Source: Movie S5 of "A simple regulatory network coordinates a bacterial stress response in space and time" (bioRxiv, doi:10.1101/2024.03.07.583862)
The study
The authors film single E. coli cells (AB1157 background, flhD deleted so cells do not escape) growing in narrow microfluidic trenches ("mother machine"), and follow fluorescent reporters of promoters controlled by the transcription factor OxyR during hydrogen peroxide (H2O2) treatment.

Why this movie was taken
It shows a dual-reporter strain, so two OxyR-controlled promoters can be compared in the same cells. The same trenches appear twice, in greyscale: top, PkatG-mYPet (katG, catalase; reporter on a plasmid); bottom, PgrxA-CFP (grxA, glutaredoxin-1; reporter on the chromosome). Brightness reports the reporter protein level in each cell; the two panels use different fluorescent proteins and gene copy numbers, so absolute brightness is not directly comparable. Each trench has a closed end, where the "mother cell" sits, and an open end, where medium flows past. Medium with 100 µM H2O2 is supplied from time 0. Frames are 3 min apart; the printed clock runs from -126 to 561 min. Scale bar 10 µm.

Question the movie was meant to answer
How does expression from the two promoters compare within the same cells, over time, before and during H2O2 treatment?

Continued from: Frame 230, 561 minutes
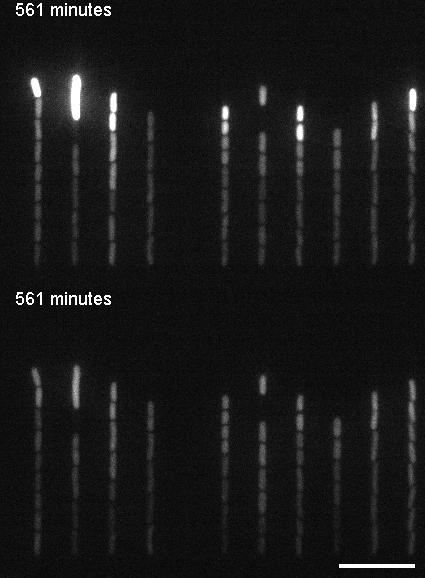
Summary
Each trench holds a growing E. coli lineage whose outer cells meet H2O2 first and probably consume it on behalf of the cells deeper in, as shown in earlier trench experiments (PMC10935545). Before treatment (-126 to 0 min), lineages doubled about every 46 minutes; PkatG-mYPet faded, mainly by dilution, and PgrxA-CFP stayed near background. PkatG-mYPet rose by 3 minutes and was two- to sixfold up by 6, most strongly near the medium; PgrxA-CFP was rising by 9 minutes at every depth, on a shallower gradient. These rises report OxyR activation, known from other work to follow oxidation by H2O2. Stacks lengthened more slowly until about 24 minutes, mainly because the outer cells slowed. In mother cells PkatG-mYPet peaked at about 21–24 minutes and fell back close to its untreated level, while PgrxA-CFP peaked at about 36 minutes and stayed roughly three- to fourfold above its own. Through 561 minutes, growth pushed bright outer cells into the flow, exposing dimmer siblings that usually re-induced katG within 6–12 minutes. Inner cells kept near-untreated growth, so shielding, induced defences and renewal of the outer cells together probably sustain proliferation.

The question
Before H2O2, PkatG-mYPet is detectable and PgrxA-CFP barely so, but this cannot rank the promoters. After H2O2, both rise in the same cells, then differ: katG gives a fast, steep pulse that largely ends in shielded cells (72–159 minutes), whereas grxA builds for longer, reaches all depths and is sustained. The later visible start of PgrxA-CFP is largely a reporter effect: in the companion strain, PgrxA-mYPet doubles by 6 minutes while PgrxA-CFP lags (Movie S6). The depth and persistence difference is not: PgrxA-mYPet also stays several times its baseline in mother cells there. During prolonged treatment the reporters are clearly coupled. Across cells they rank alike, high at the mouth and low inside, and their fluctuations at a given depth rise and fall together, with katG swinging about twice as widely near the mouth. Single cells still disagree (saturated PkatG-mYPet with modest PgrxA-CFP at 246), but two reporters of one promoter also agree only moderately in the companion strain, so this does not prove separate regulation. Display saturation, CFP lag and plasmid copy number limit finer conclusions.

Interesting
First, losing outer siblings often triggers katG induction in survivors (60–63, 231–246 and 363–378 minutes), sometimes several cells deep and before a cell is itself outermost (498–507), suggesting collective scavenging. I am fairly confident of the sequence, moderately of the cause here. Test it by measuring H2O2 along trenches with a HyPer-type sensor, or with scavenging-deficient neighbours (katG ahpCF mutants).

Second, rare cells become exceptionally bright in both reporters (42 and 561 minutes); the later one is long, elongates slowly, does not visibly divide and brightens past a sibling that is more exposed. Damage, perhaps with SOS-induced filamentation, might slow dilution and let reporter accumulate. The state is clear, its cause uncertain. Add an SOS reporter, measure elongation rates and follow survival.

Third, mother cells keep grxA reporter several times above baseline for hours while katG reporter is almost back to its untreated level. Possibly grxA needs less oxidised OxyR than katG, so low leakage of H2O2 past the outer cells sustains one and not the other. I am confident of the difference, moderately of the explanation. Put both promoters on the chromosome, swap the fluorophores, and measure dose responses in isolated cells.

